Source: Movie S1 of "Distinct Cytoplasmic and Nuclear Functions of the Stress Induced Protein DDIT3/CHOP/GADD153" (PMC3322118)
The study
DDIT3 is a leucine zipper transcription factor that accumulates in stressed cells. The authors made stably transfected clones of the human fibrosarcoma line HT1080 that express a DDIT3 fusion protein, and used them to study DDIT3 target genes and functions.

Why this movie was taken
It is part of the basic description of the fusion protein, DDIT3morEGFP, in living cells. The protein is full-length DDIT3 joined to the ligand binding domain of the mouse estrogen receptor (mor) and to EGFP. The domain carries a mutation (G525R), so it does not bind estrogen but still binds 4-hydroxy-tamoxifen. Green is EGFP and shows where the fusion protein is; there is no separate marker for nuclei or cell outlines. Single panel, Leica fluorescence microscope, one image every 20 s for 1 h (181 frames). Tamoxifen (100 nM) was added after 5 min, about frame 16. Scale bar 75 µm.

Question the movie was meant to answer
Does the distribution of the green fusion protein within the cells change after tamoxifen is added and, if so, how and how soon?

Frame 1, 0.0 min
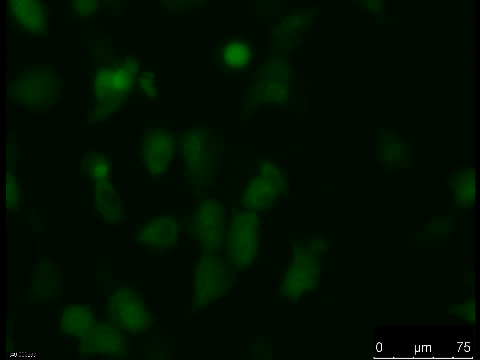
These HT1080 fibrosarcoma cells carry a transcription factor whose location is meant to be under drug control. In other work, DDIT3 is a C/EBP-family leucine zipper protein that rises during stress, for example through PERK and ATF4 when the endoplasmic reticulum is overloaded, and acts largely in the nucleus by pairing with other zipper proteins. Here it is made constitutively and joined to the mutant estrogen receptor domain. Such domains attract Hsp90 complexes, which block or mislocate the fused protein until ligand changes the domain's shape and releases it (PMC2408571). The experiment asks whether the ligand alone moves DDIT3 that has already been made.

No ligand has been added yet, and DDIT3morEGFP is present in both cytoplasm and probable nuclei, but cells differ. The larger cell of the central touching pair, the small cell left of centre and the cell below the small bright one hold less of it in an oval ringed by brighter cytoplasm. Others, such as the broad cell below the bright round one, the dim central cell and the lower-left spindle cell, already show a somewhat brighter oval, either from the thicker cell body around the nucleus or from some protein being nuclear without ligand; this widefield view cannot separate these. Many look nearly even. The intensely bright, round cell is probably mitotic or dying, its contents stacked into a thicker body, so it is a poor guide to localisation.

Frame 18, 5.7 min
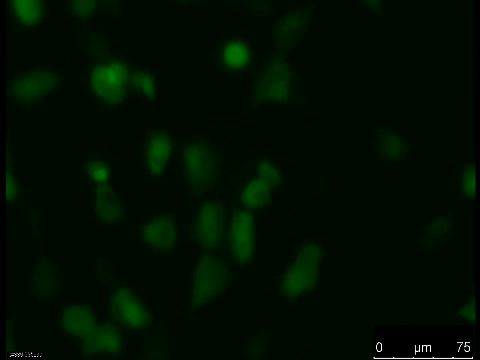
The cells draw in their edges during this interval, while DDIT3morEGFP stays in both cytoplasm and nucleus. A trailing process shortens into a rounded body in the upper-left cluster, and several other cells become narrower or smoother in outline. Much of this is under way by 2 to 3 minutes, before tamoxifen, so the drug cannot have started it. Actomyosin contraction and loosened adhesions probably drive it, through ordinary motility or a response to cooling, handling or illumination; the movie cannot separate these.

This matters for the later reading, because a contracting cell stacks more cytoplasm over its nucleus. One central cell loses its dim oval and looks brighter in the middle before the drug arrives, so thickening or a focus change could explain it as well as import. Other cells still show the dimmer oval with a brighter rim. Tamoxifen has been present for only about 40 seconds, and no general move into nuclei is visible yet.

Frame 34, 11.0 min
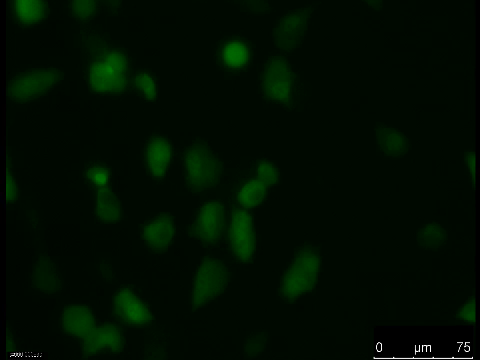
About six minutes into tamoxifen, DDIT3morEGFP still shows no general shift into nuclei. The larger cell of the central touching pair keeps a clearly dimmer oval, only about half as bright as its brightest cytoplasm, and the contrast has grown since the start as the cell draws its cytoplasm together on one side. The small cell left of centre and the cell below the small bright one also keep dim ovals. In the cells that had a brighter oval before the drug, that oval persists; only in the broad cell below the bright round one does it begin to stand out a little more, a change still too small to call import with confidence. Tamoxifen probably crosses membranes readily, so the delay more likely lies in binding, remodelling of the Hsp90-held receptor domain, or import through nuclear pores; the movie cannot tell which.

The cells meanwhile keep changing shape. The broad cell beside the bright round one withdraws its side and becomes narrower, and a faint elongated cell at far right rounds up by about 8 minutes. This continues the retraction seen before the drug, so it need not be a tamoxifen response. The bright round cell stays round and does not divide.

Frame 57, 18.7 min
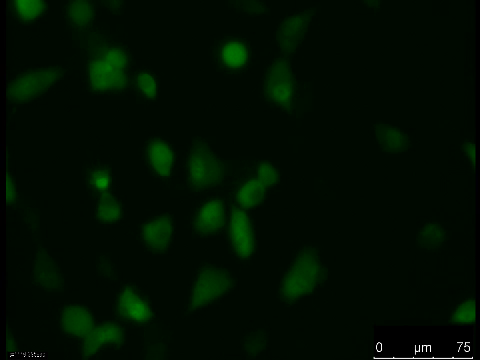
DDIT3morEGFP begins to gain in the probable nuclei of a few cells, almost 14 minutes into tamoxifen, but the population has not switched. The broad cell below the bright round one leads: its oval goes from about 1.5 to 1.9 times the cytoplasm between 11 and 18.7 minutes, with the first rise by 14.7. The dim central cell and the lower-left spindle cell gain slightly. All three carried a brighter oval before the drug, so the evidence is the rise, not the oval itself. In the leading cell the total signal hardly changes, so protein already made is moving, as expected if ligand-bound receptor domains leave Hsp90 and nuclear import outpaces export. Thickening or focus could still contribute, and without a nuclear marker the ovals are only probable nuclei. The larger cell of the central touching pair and the small cell left of centre still keep dimmer ovals, so any response is uneven.

Retraction is no longer the only movement: one central cell pulls in its side extension by about 16 minutes, while both broad cells put out faint, thin margins, probably actin-driven lamellae. Such thinning would reduce cytoplasm over the nucleus and make import easier to see.

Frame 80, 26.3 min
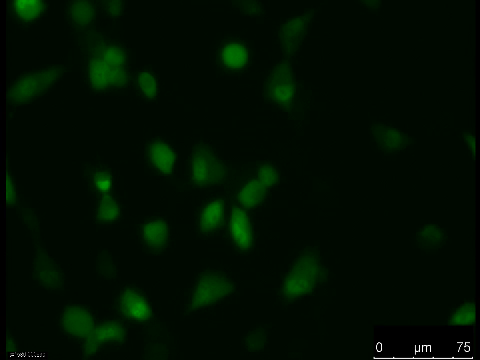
DDIT3morEGFP is now gathering in the probable nuclei of more cells, about 21 minutes into tamoxifen. Brighter ovals sharpen in the three cells noted earlier, and distinct ovals now stand out in the long spindle cell at far left, the broad cell at lower right and the cell beside the large round one at lower left. The first two of these largely keep their outlines, so contraction alone explains their change poorly. Small dim spots within the lower-right oval may be nucleoli, which would support its being a nucleus. The dim cells at far right show a modest gain in ovals they already had.

The nucleus-poor cells are starting to fill too. The larger cell of the central touching pair still has a dimmer area beside brighter cytoplasm, but the difference shrinks, and the dim oval of the small cell left of centre nearly fades. The shift is gradual and uneven, probably because ligand-bound receptor domains progressively favour import or nuclear retention. Considerable cytoplasmic signal remains. Two central cells also become more compact, so their brighter middles could partly reflect thickening.

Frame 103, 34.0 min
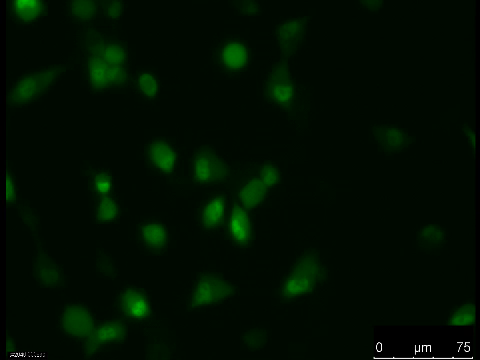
DDIT3morEGFP continues to build up in probable nuclei, about 29 minutes into tamoxifen, and the contrast with cytoplasm is now stronger in many cells. The triangular cell at lower centre, only faintly mottled at 26 minutes, shows a distinct brighter oval from about 30 minutes, nearly twice its cytoplasm by 34. It changes shape little meanwhile, and its total signal does not rise, which favours import over thickening or new synthesis. Ovals also sharpen in the dim central cell, the central spindle cells and the broad lower-right cell.

Two cells reverse their starting pattern or begin to. The small cell left of centre, whose nucleus had been dimmer than its cytoplasm, now has a slightly brighter oval there, and the larger cell of the touching pair has become nearly even. Its small neighbour already shows a brighter oval, so the two respond at different times. Such reversals are hard to explain by thickening alone.

Dim spots within several ovals, clearest in the triangular, dim central and lower-right cells, are probably nucleoli with less fusion protein. They suggest that the protein enters the nucleoplasm, where DDIT3 could meet chromatin and zipper partners; binding itself cannot be seen. Cells may differ in fusion protein load, Hsp90 release or import capacity. The bright round cell does not visibly change.

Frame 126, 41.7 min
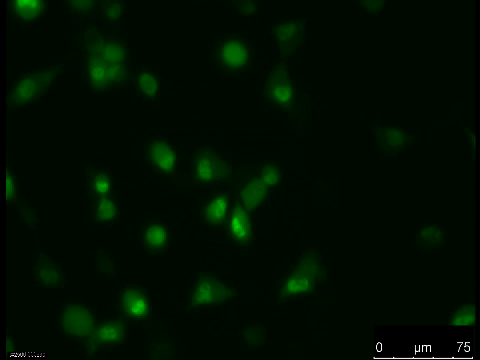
DDIT3morEGFP keeps moving into the probable nuclei about 37 minutes into tamoxifen, at much the same pace as before in most cells. The triangular cell shows this best: its oval rises from about 2.0 to 2.4 times the cytoplasm since 34 minutes while its outline and total signal barely change, so import or retention explains this better than thickening. The broad cell below the bright round one and the far-left spindle cell climb as well. The lower-left spindle cell has levelled off, so import and export may be nearing balance there. Dim spots stay in place within the triangular, broad central and lower-right ovals, which fits nucleoli better than passing vesicles.

The small cell left of centre loses its corner by about 38 minutes and becomes round. Contraction stacks its contents and brightens the whole cell, but an off-centre oval stays distinct and brighter than the rest, so its nucleus is gaining protein too, and the rounding is probably cortical contraction rather than mitosis, in which the compartments would mix.

In the touching pair, the small cell's oval now holds a dim spot, probably a nucleolus. Its larger neighbour is nearly even, with at most a faint dim spot, and the large lower-left cell stays even, so the response is still incomplete across the population.

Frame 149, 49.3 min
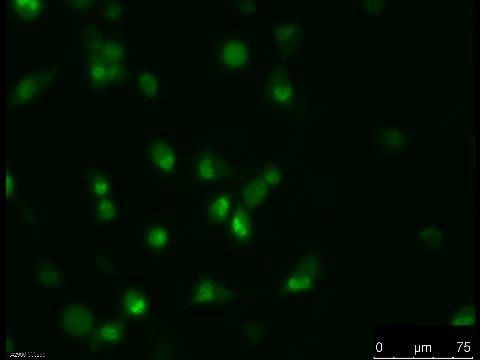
DDIT3morEGFP goes on building up in nuclei about 44 minutes into tamoxifen, and the laggards now join in. The larger cell of the central touching pair, nearly even at 41 minutes, shows a faint brighter oval around a dim spot, probably a nucleolus, from about 45 minutes. It held a dimmer oval for the first half hour, so its protein has passed from nucleus-poor through even to slightly nuclear. Its small neighbour shows a much brighter oval with its own dim spot. Two touching cells in the same medium thus respond at different times, which points to differences within the cells, such as Hsp90 release or import and export rates, rather than to drug supply. The large lower-left cell stays even.

The cell that rounded up left of centre keeps a brighter, off-centre oval, most likely its nucleus. In the triangular cell the oval strengthens again, to about 2.8 times the cytoplasm, while the lower-right cell changes less and its dim spots stay in place. Cytoplasmic signal persists, but the continuing gains show that import still outpaces export in many cells. In the left central spindle cell the nuclear protein starts to look patchy.

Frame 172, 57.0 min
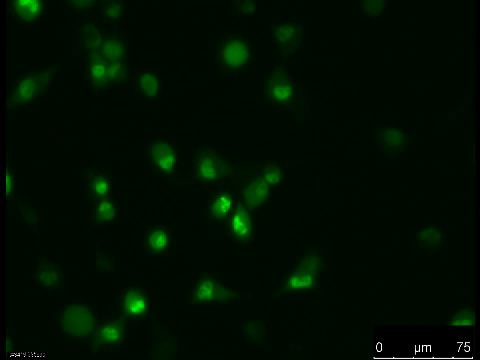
DDIT3morEGFP now clearly gathers in the probable nucleus of the larger cell of the central touching pair, about 52 minutes into tamoxifen. The faint oval near its small neighbour strengthens, to roughly one and a half times the cytoplasm, around a persistent dim spot, probably a nucleolus, while the cytoplasm dims slightly and the outline barely changes. This cell was delayed rather than unresponsive, probably because its balance of Hsp90 release, import and export changes more slowly.

The left central spindle cell concentrates the protein into brighter, sharply divided patches and small points within its nucleus. The cell also becomes slightly more compact, and focus may contribute, but its total signal is nearly unchanged, so this is mainly rearrangement. The rounded cell left of centre keeps a distinct oval, which grows brighter relative to the rest of the cell.

The triangular cell's oval is still gaining, to about 3.1 times the cytoplasm, and the far-left spindle cell's gains as well; the lower-right cell changes less. The large lower-left cell is still even: redistribution is widespread, still advancing, and incomplete.

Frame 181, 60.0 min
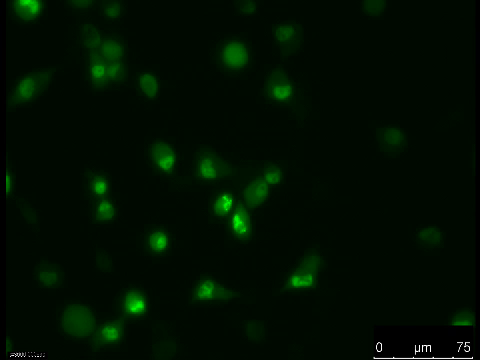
DDIT3morEGFP is still edging toward nuclei at the end of the movie, about 55 minutes into tamoxifen, so a steady state has not been shown. The triangular cell and the far-left spindle cell end with ovals roughly 3.3 and 3.5 times as bright as their cytoplasm, slightly more than three minutes earlier, with dim spots in place in the triangular cell. The lower-right and lower-left spindle cells have nearly levelled off, so import and retention may roughly balance export there. The oval in the larger cell of the touching pair persists and strengthens a little. The left central spindle cell still holds the protein in sharply divided patches and points; these could be nucleoplasm between nucleoli, or clustered protein or condensed chromatin, which this movie cannot tell apart.

Across the hour, the fusion protein shifted from a nucleus-poor, even or only mildly nuclear distribution toward nuclei. The first rise came about 6 to 10 minutes after the drug, the shift was widespread by 20 to 30 minutes, and it continued to the end. Total signal in individual cells stayed nearly constant, so the protein moved rather than being newly made. The large lower-left cell and the bright round cell remain even. The timing fits ligand-driven release from Hsp90, but without an untreated control or nuclear marker this movie alone cannot prove that cause.

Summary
DDIT3morEGFP is made continuously, and its location, rather than its synthesis, is meant to be drug-controlled. In other work, Hsp90 complexes hold the estrogen receptor's hormone-binding domain and ligand releases them, which can free a fused protein within minutes (PMC2408571). Before tamoxifen (0 to 5 min), the HT1080 cells carried the protein in both compartments: some had a dimmer nuclear oval, some were even, and some already had a mildly brighter oval. Many cells were already retracting, so this shape change did not need the drug. At 11 min there was no general shift. The broad cell below the bright round one rose first, by 14.7 min; others followed by 18.7 to 26 min, and the shift was widespread at 34 min. Dim spots inside the ovals, probably nucleoli, support their being nuclei. In nine cells followed through the hour, the mean ratio of probable nucleus to cytoplasm went from about 1.1 at 11 min to 1.8 at 34, 2.4 at 49 and 2.9 at 60. It rose steadily, although a few cells levelled off after about 35 to 40 min. Total signal per cell stayed nearly constant, so protein moved rather than being made. Two cells reversed from nucleus-poor to nucleus-rich: the small cell left of centre by 34 min, and the touching pair's larger cell faintly from 45 min and clearly by 53 to 57. Cytoplasmic protein remained at 60 min.

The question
Yes: the fusion protein's distribution changes after tamoxifen, toward probable nuclei. The earliest cell begins about 6 to 10 min after addition; the shift is widespread by 20 to 30 min and continues to the end without a clear plateau, with cytoplasmic protein remaining and a few cells staying even. Comparing 0 and 11 min with 34, 49.3 and 60 min shows this, most convincingly in the triangular lower-centre cell and in the two cells whose dim nuclei became bright, which thickening alone would not produce. The movie answers clearly that redistribution occurs, and fairly well when, but only partly how. Retraction blurs the onset, import cannot be separated from retention, and without an untreated control tamoxifen is not proved to be the cause.

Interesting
Two round cells, the bright one and the large lower-left one, stay even. The bright one keeps its size; the lower-left one draws in slightly during the first 10 min, then rounds and re-expands to about its starting size. They could be dying, or mitotic with their contents mixed. I am confident that they stay even, unsure why. A DNA dye, a membrane-integrity dye and longer imaging would distinguish these.

The left central spindle cell ends with sharply divided bright patches and points. These could be nucleoplasm between nucleoli, protein clusters or protein on condensed chromatin. In other work, the related oncoprotein FUS-DDIT3 forms nuclear granules in HT1080 cells (PMC2804592), but that need not hold for DDIT3 itself. The patches are clear; their identity is uncertain, and compaction or focus may contribute. Confocal imaging with DNA and nucleolar markers, plus FRAP and a morEGFP-only control, would test this.

Touching cells respond at different times: the pair's small cell shows a brighter nucleus by 34 min, its larger neighbour only from about 45 min. Hsp90 capacity, transport rates or fusion protein load might differ. I am confident of the lag, but not the mechanism. Single-cell nuclear-to-cytoplasmic ratios with a nuclear marker, Hsp90 inhibition and export blockade could test it.

